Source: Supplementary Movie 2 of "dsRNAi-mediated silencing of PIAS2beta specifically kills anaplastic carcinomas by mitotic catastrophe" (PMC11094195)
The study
The authors use double-stranded RNA interference to lower PIAS2b, the beta isoform of the E3 SUMO ligase PIAS2, in human thyroid cell cultures and follow what the cells do.

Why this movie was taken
It follows living primary cultures from anaplastic thyroid carcinoma (ATC), starting at day 2 after transfection. Left panel: ns-dsRNAi (non-target control); right panel: PIAS2b-dsRNAi. The file joins three clips, each expected to have a title: (1) T-UC2 co-transfected with histone H2B-GFP (written H2-GFP on the frame; green, chromatin label, only in transfected cells); (2) T-UC1 with SiR-DNA; (3) T-UC2 with SiR-DNA. SiR-DNA is a far-red DNA dye shown in red, brighter where chromatin is condensed. Grey is the transmitted-light image. Each panel has a clock, apparently hours:minutes:seconds. It reads zero at the start of the file and about 14:22 at the end; it probably restarts for each clip, and whether it passes 24 h is not known. No scale is given.

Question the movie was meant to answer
How do the cells and their chromatin behave over time, and does this differ between the two treatments?

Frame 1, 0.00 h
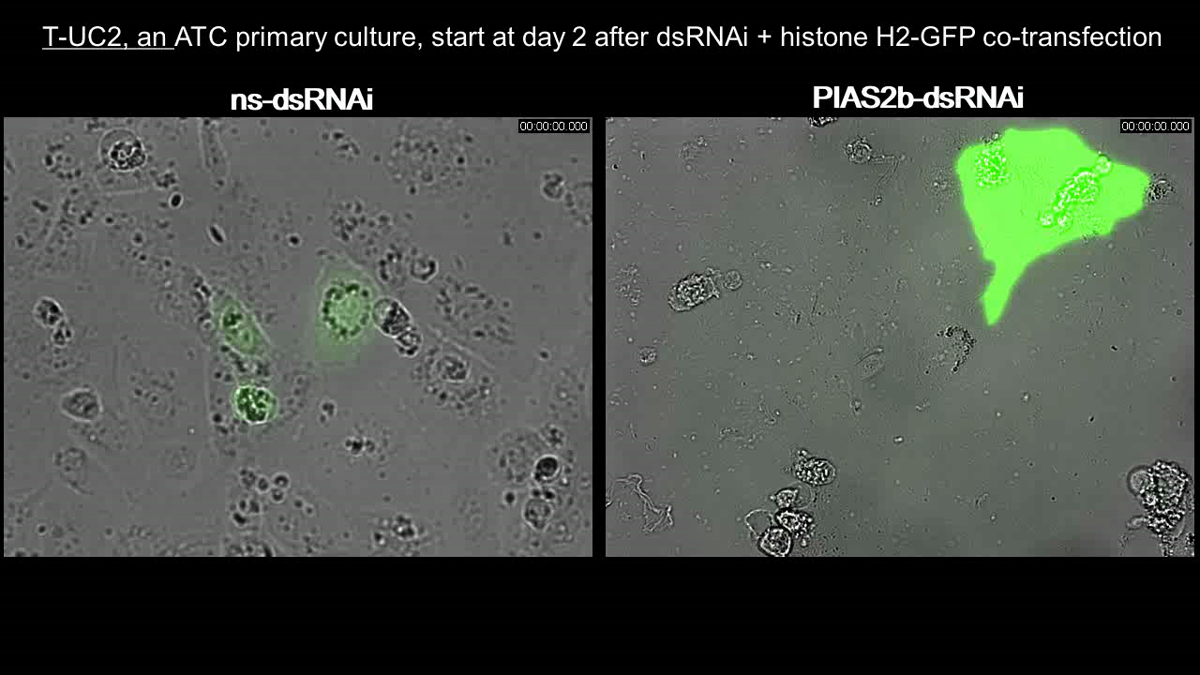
These cultures are anaplastic thyroid carcinoma cells, dedifferentiated tumour cells that have largely lost thyroid function and, as known from other work, divide fast with unstable genomes. PIAS2b is an E3 ligase that helps the E2 enzyme UBC9 attach SUMO to target proteins; SUMOylation regulates transcription, DNA repair and chromosome segregation. Lowering PIAS2b by dsRNAi therefore asks whether these cells still need it to divide or survive, with H2B-GFP reporting chromatin in transfected cells.

Two days after transfection, the control cells form a crowded, mostly spread layer, with granules and vesicles packed around their nuclei. Three carry H2B-GFP: two are attached, and one is compact and round, which could mean mitosis or death. The PIAS2b-dsRNAi field is sparse, with shrunken, granular bodies and bleb-like clumps that suggest cells have already died, although one field cannot exclude uneven seeding or transfection toxicity.

One large PIAS2b-dsRNAi cell remains spread, with a tapering process. H2B-GFP fills its whole outline, probably because histone is overexpressed beyond what chromatin can incorporate, and the saturated signal hides its nucleus. The granular bodies over it may be its own contents or dying neighbours lying on top.

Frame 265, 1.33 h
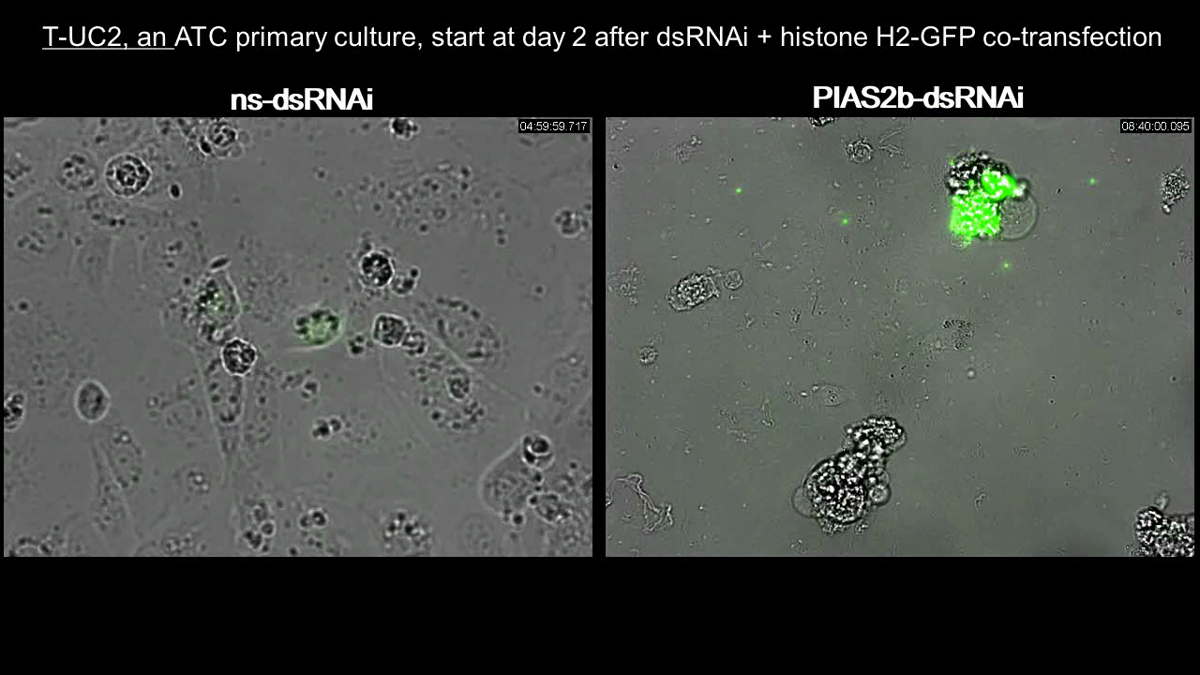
The large H2B-GFP cell in the PIAS2b-dsRNAi culture dies. By 1 h 20 min on its clock it has pulled in its process and contracted to a granular, knobbly mass, which probably needs actomyosin tension and loss of adhesion. It sheds GFP-bearing particles by 3 h. A smooth bleb, still full of GFP at 4 h 40 min, has lost most of it by 5 h and all by 5 h 40 min, so its membrane probably became leaky and lost soluble histone, while the granular body retains signal, perhaps chromatin-bound. This fits apoptosis-like contraction turning lytic; saturation cannot exclude a failed mitosis first.

Below it, a large round unlabelled cell with small bodies attached appears within one 10-minute step at 4 h 20 min, then turns granular and blebs. It may be a thinly spread cell that contracted and lifted the dead bodies lying on it, or a cluster that drifted in, because no flat cell is visible there beforehand.

In controls, one H2B-GFP cell divides: it rounds up by 1 h 20 min with compact, bright chromatin, is two touching bodies of unequal size by 1 h 40 min, both with GFP, and then flattens. The compact round cell loses most of its GFP between 30 and 40 min and never respreads, which favours death with a leaky membrane. Control imaging stops at 5 h, so later stages lack comparison.

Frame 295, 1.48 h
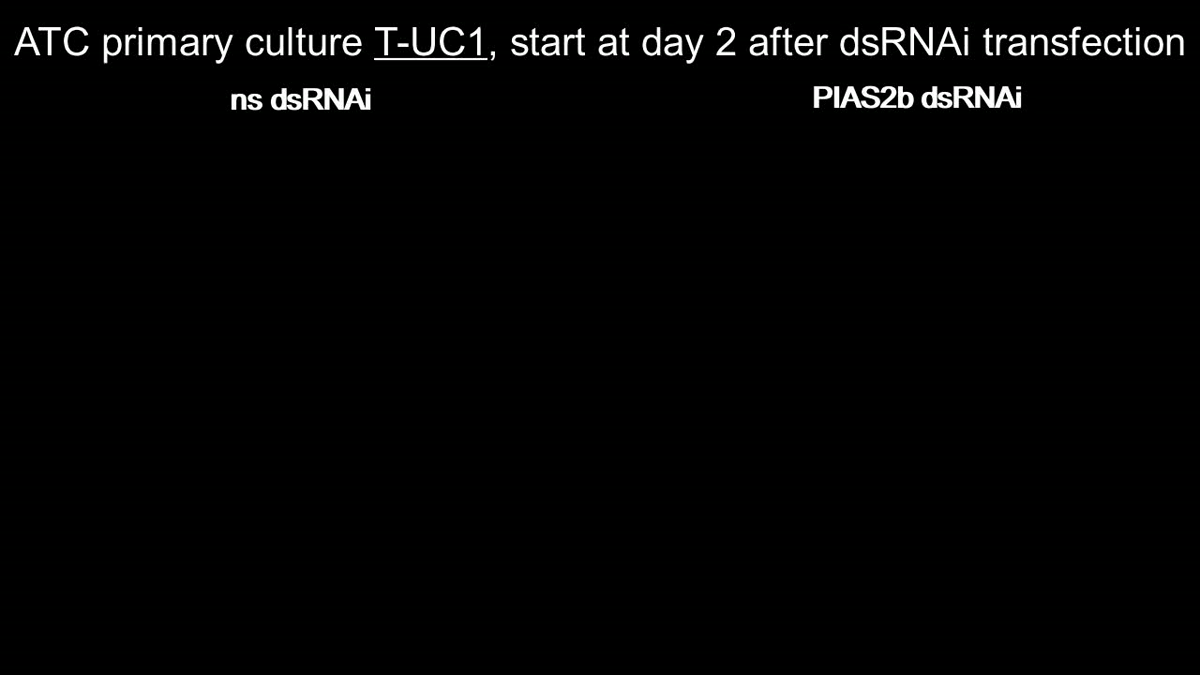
No cells are visible over this interval. The T-UC2 clip has ended and the T-UC1 title has come up over empty panels, so nothing new can be said about division or death. In the last T-UC2 view, at 8 h 40 min on its clock, the PIAS2b-dsRNAi cells were still contracted, granular and blebbed, with no sign of respreading.

T-UC1 is a separate primary ATC culture, also followed from day 2, so it can test whether that collapse is particular to T-UC2. Its chromatin is labelled with SiR-DNA, a Hoechst-based dye that binds DNA directly. The dye should report on untransfected cells too and avoids excess H2B-GFP filling the cytoplasm, which should help separate ordered mitotic chromosomes from the shrunken, fragmented chromatin of dying cells. In other cells SiR-DNA can itself cause DNA damage and delay division, so the ns-dsRNAi control remains essential.

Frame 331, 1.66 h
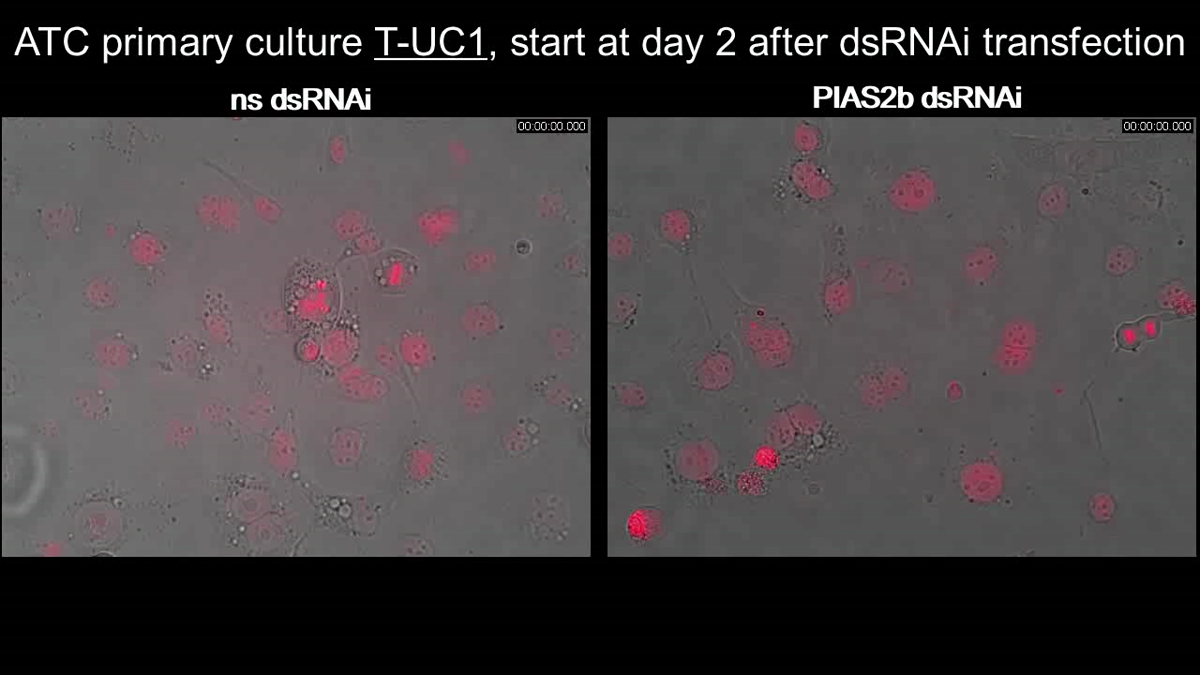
T-UC1 cells are still mostly spread and in interphase at time zero in both cultures. SiR-DNA fills rounded nuclei with dark spots that are probably nucleoli, where DNA is sparse. The widespread collapse seen in T-UC2 is therefore not present here at day 2, perhaps because knockdown, sensitivity or timing differs.

Control cells are in mitosis. One rounded cell holds its chromosomes in a compact bar, like a metaphase plate seen edge-on. Its much larger neighbour has irregular condensed chromatin with a separate bright piece, suggesting unaligned chromosomes or an abnormal spindle, plausible for an aneuploid ATC cell even without knockdown.

In the PIAS2b-dsRNAi culture, which is sparser, a cell is probably finishing division: two small round cells joined at a narrow neck each hold a compact, bright chromatin bar, the two bars lying nearly parallel, as in telophase. At least some cells treated with the dsRNA can therefore still get through mitosis, although this one may have escaped transfection. Elsewhere, very bright compact masses and a speckled body could be mitotic or pyknotic and fragmenting chromatin. Whether they divide, respread or break up will decide.

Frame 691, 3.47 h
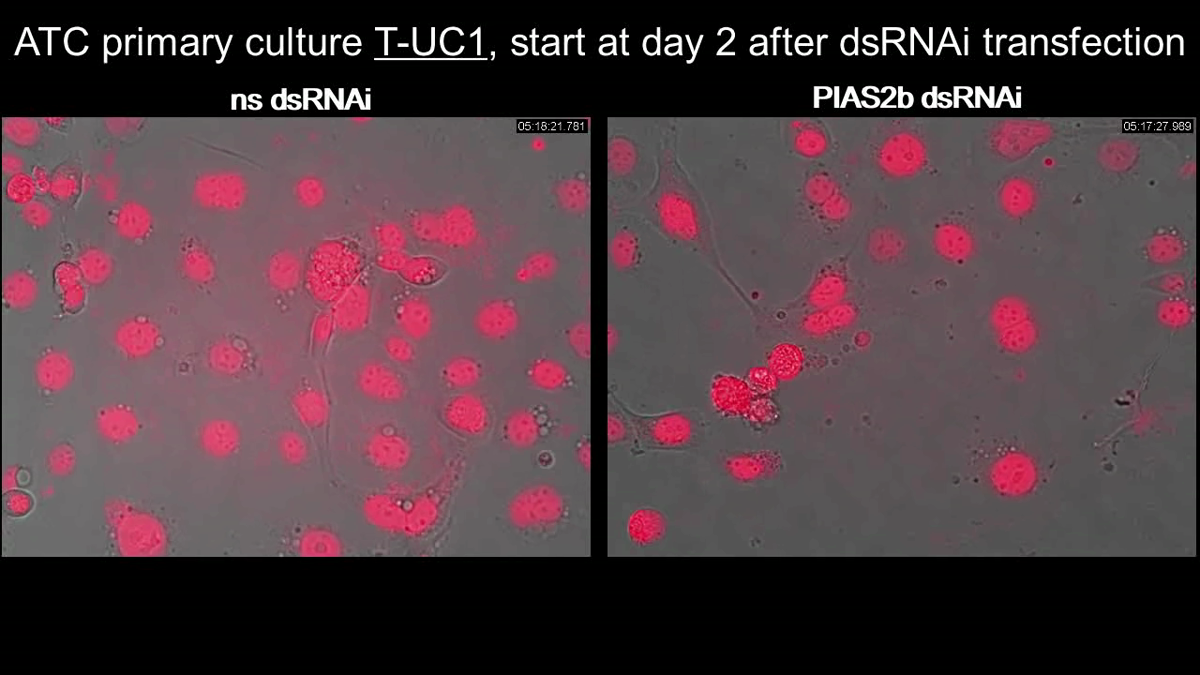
Control T-UC1 cells go through mitosis with mixed success, while the PIAS2b-dsRNAi culture completes one division and then loses cells by rounding. The control metaphase cell elongates at about 1 h 23 min and is two daughters by 1 h 32 min. Its giant neighbour gathers its chromatin into several rounded lumps by 2 h 07 min, splits into lobes from 2 h 43 min, then fuses back into one body by 4 h 46 min, as in a multipolar division that fails at cytokinesis. Another control cell rounds by 39 min, is briefly lobed near 3 h 36 min, then flattens with apparently one large nucleus: probably slippage or failed cytokinesis. Abnormal division therefore occurs without PIAS2b knockdown, perhaps through aneuploidy or dye stress; in other cell lines, illuminated SiR-DNA entangles chromosomes and impairs their separation (PMC10509460).

In the PIAS2b-dsRNAi culture, the telophase pair separates within 30 min; the daughter that stays in view is flat with a nucleolus-spotted nucleus by about 5 h. A cell with two adjacent nuclei contracts within 20 min near 3 h, dropping its vesicles and leaving strands, and becomes a smooth ball almost filled by its nucleus. A neighbour collapses at 4 h 28 min. Their chromatin becomes coarsely speckled with no plate, which fits death from interphase or a block in early mitosis. Most other nuclei remain intact; their general brightening in both cultures probably reflects SiR-DNA uptake, not condensation.

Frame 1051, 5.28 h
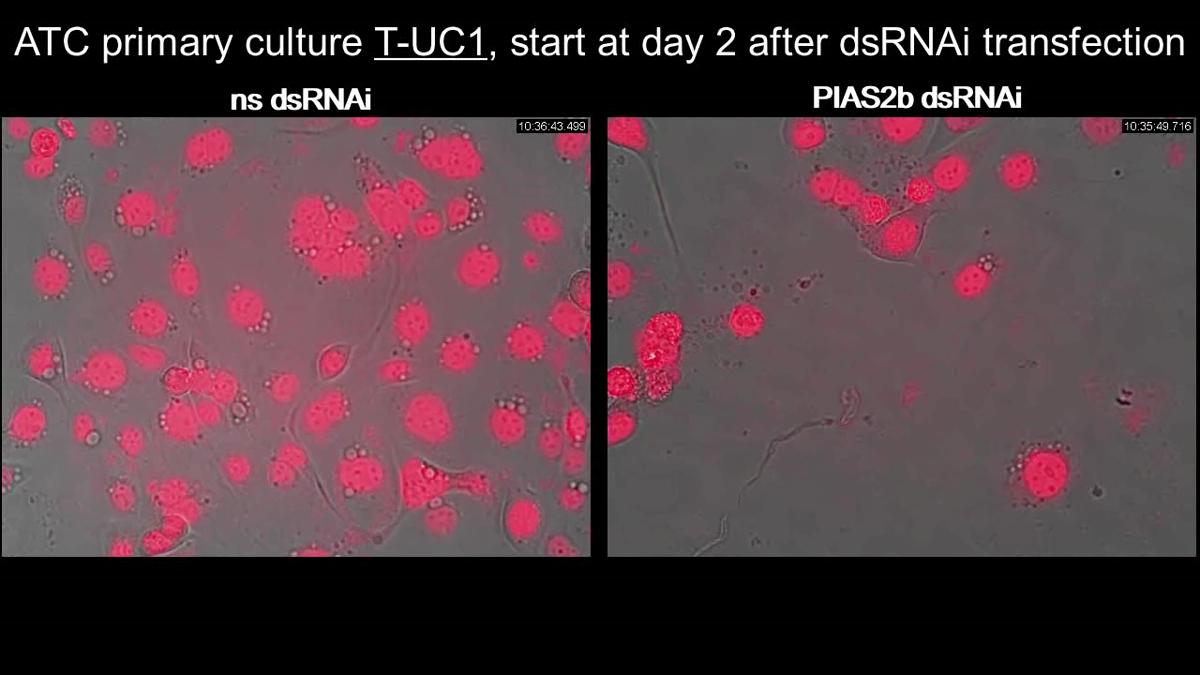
The PIAS2b-dsRNAi T-UC1 culture keeps losing cells one by one. Two or three cells beside the dying clump, still with smooth nuclei at 5 h 17 min, round up and draw into it by about 9 h 40 min, and their chromatin becomes coarsely speckled. Another contracts, trailing a strand, and ends as an isolated speckled ball amid debris. A second group forms above: one faint nucleus shrinks into a small speckled ball between 5 h 40 and 6 h 50 min, and a spindle-shaped cell contracts by 8 h 35 min into a smooth ball whose chromatin is brightest at the nuclear rim, then coarse by 10 h 36 min. Nothing rounded respreads, and I see no metaphase plate or anaphase. Smooth rounding followed by coarse chromatin fits death from interphase or a stall in early mitosis.

Not all the emptied area is death. A tapered cell crawls away with an intact nucleus, and a large binucleate cell moves up beside the second group. The large lower cell leaves behind a long process, separated from its body by 8 h 50 min, yet its nucleus does not condense, so it has retracted but not visibly died.

Control cells remain crowded and mostly spread. The giant cell flattens into a vacuolated mass with several nuclear lobes, strengthening the case for failed division, although overlapping neighbours could contribute.

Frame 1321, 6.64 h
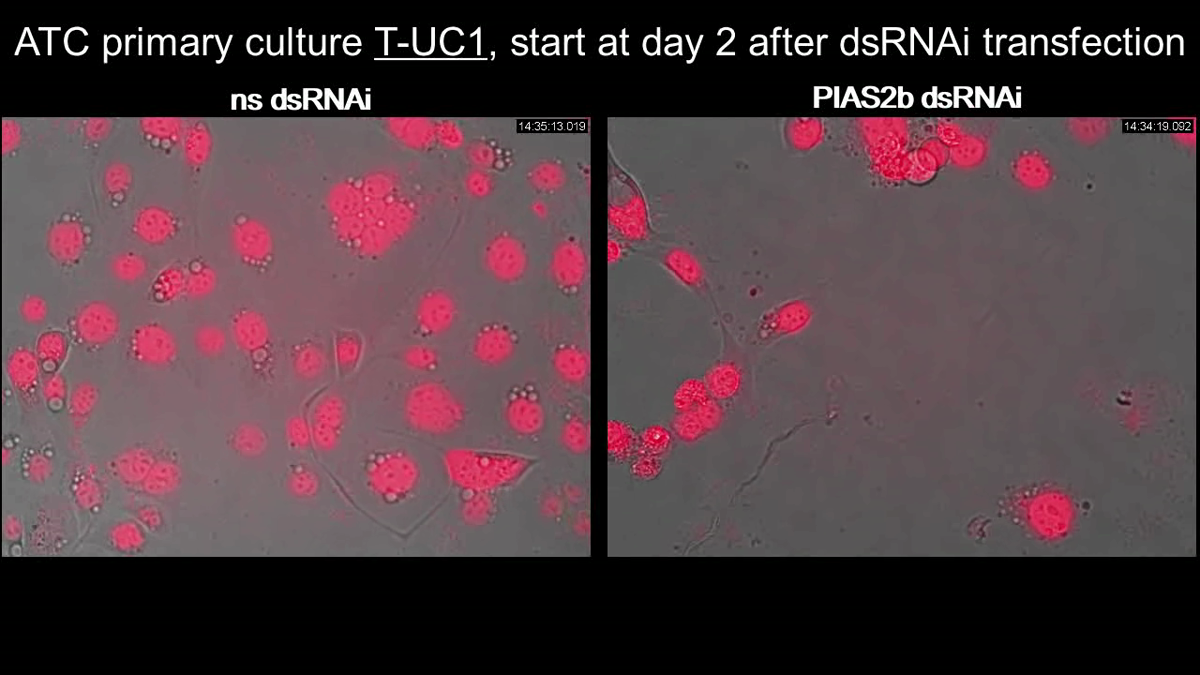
More PIAS2b-dsRNAi T-UC1 cells lose their grip and round up, again without a visible metaphase plate or anaphase. The binucleate cell that had reached the edge of the upper clump, still spread with a lamella at 10 h 36 min, draws in by 11 h and is a smooth ball with a diffuse, uncondensed nuclear area by 11 h 11 min. It then merges into the clump, which tightens and contains speckled chromatin and clear rounded bodies, probably blebs or swollen cells. Having two nuclei may mean that an earlier division had already failed, but its chromatin does not align before it detaches.

Survivors remain motile. A vesicle-laden cell crawls across the gap with an intact nucleus, and a long process fans out against the isolated speckled ball. That ball drifts into the lower clump, probably pulled or pushed. The large lower cell keeps its intact nucleus.

In controls, a cell already round at 11 h 23 min gathers its chromatin into clumps by 12 h 33 min and splits into two or more bodies between 12 h 51 and 13 h 18 min. These then draw back together and flatten over close-set nuclei, so it may repeat the giant cell's failed cytokinesis, though the field edge cuts it off. The giant cell's nuclear lobes move together, strengthening multinucleation over overlapping neighbours.

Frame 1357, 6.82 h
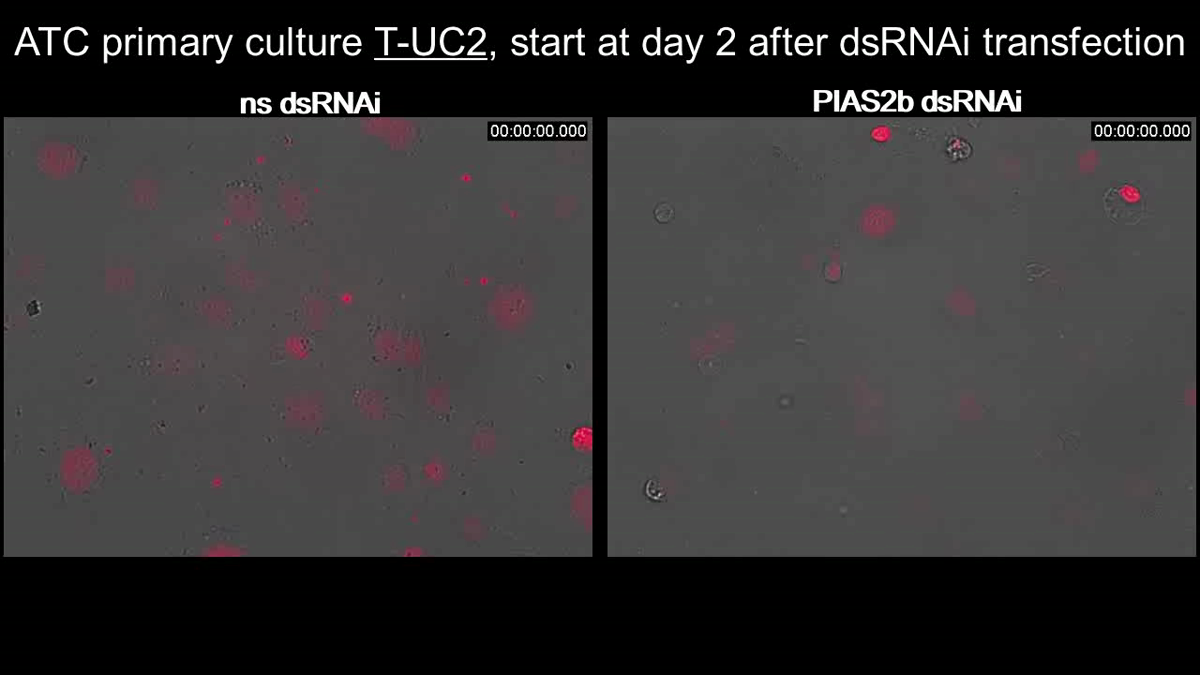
This is the T-UC2 culture again, at the start of its own clip, so the differences from T-UC1 reflect a new culture and nothing has happened to the earlier cells. Unlike the H2B-GFP clip, SiR-DNA can show the chromatin of untransfected cells too.

Most control cells are in interphase, with broad, faint nuclei dotted by probable nucleoli and granules around them. One compact, bright cell at the field edge could be mitotic or dying. Scattered bright specks are probably DNA-bearing debris or micronuclei, so some background death is likely.

The PIAS2b-dsRNAi culture has fewer nuclei, repeating the sparseness of the first T-UC2 field and making a chance field less likely, though not excluding transfection toxicity. A small, intensely labelled mass sits off-centre in a pale round body, suggesting pyknosis in a swollen or leaky cell; a few granular bodies hold little DNA signal. Several diffuse nuclei remain, so loss is incomplete. The overall faintness probably reflects early dye uptake.

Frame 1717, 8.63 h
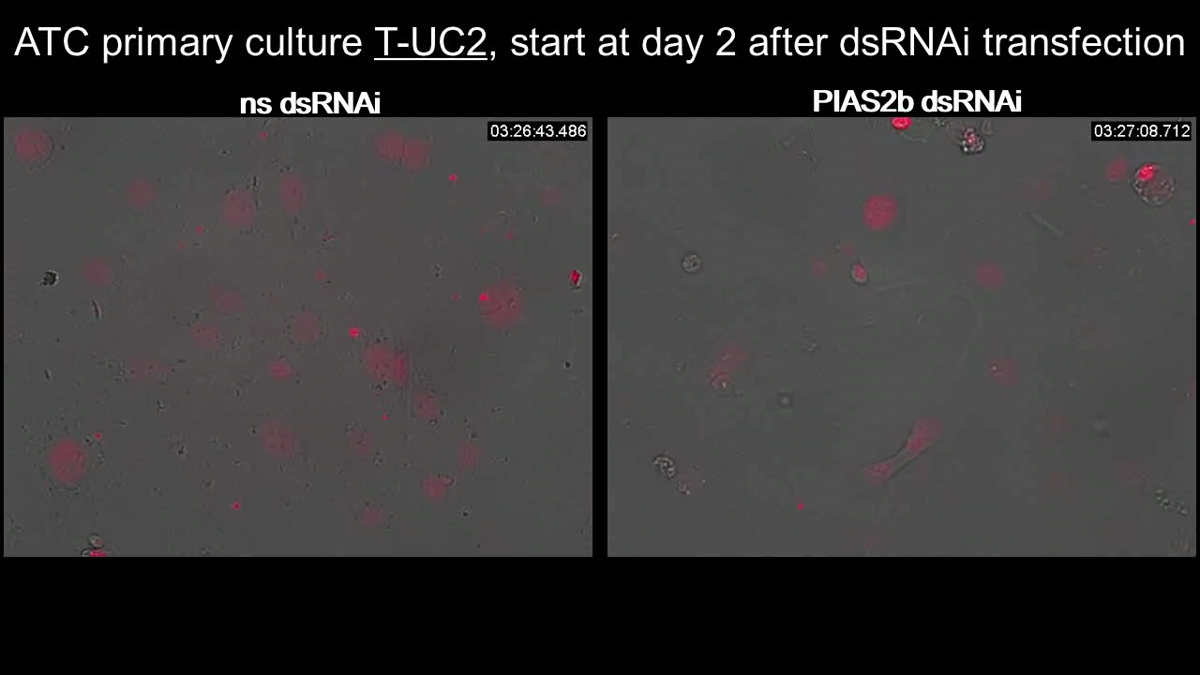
One PIAS2b-dsRNAi cell changes shape without condensing its chromatin, while control cells stay in interphase. At the start two faint nuclei appear to lie against each other in a thinly spread cell. Between 36 and 48 min it pulls in its edges to a compact, granular body in which nuclear signal fills most of the outline, then stretches into a tapered form with a narrow waist and signal toward both ends by 3 h 27 min. It is probably a binucleate cell, or two closely attached daughters, crawling in opposite directions; no condensed chromosomes or anaphase appear, so any division came earlier.

In the pale, swollen cell, the condensed mass fades and becomes irregular, while a weak SiR-DNA signal spreads through the ballooned body from about 2 h 20 min. Chromatin may be breaking down and leaking, or a failing membrane may be admitting dye, so pyknosis is progressing to breakdown. Other PIAS2b-dsRNAi nuclei remain intact.

In controls, a DNA-bearing speck moves up to a large nucleus and stays, suggesting taken-up debris rather than a micronucleus. The bright edge cell leaves view undivided. Nuclei dim slightly rather than brighten, which argues against early dye uptake as the cause of the faintness; weak dye retention, bleaching or focus is possible.

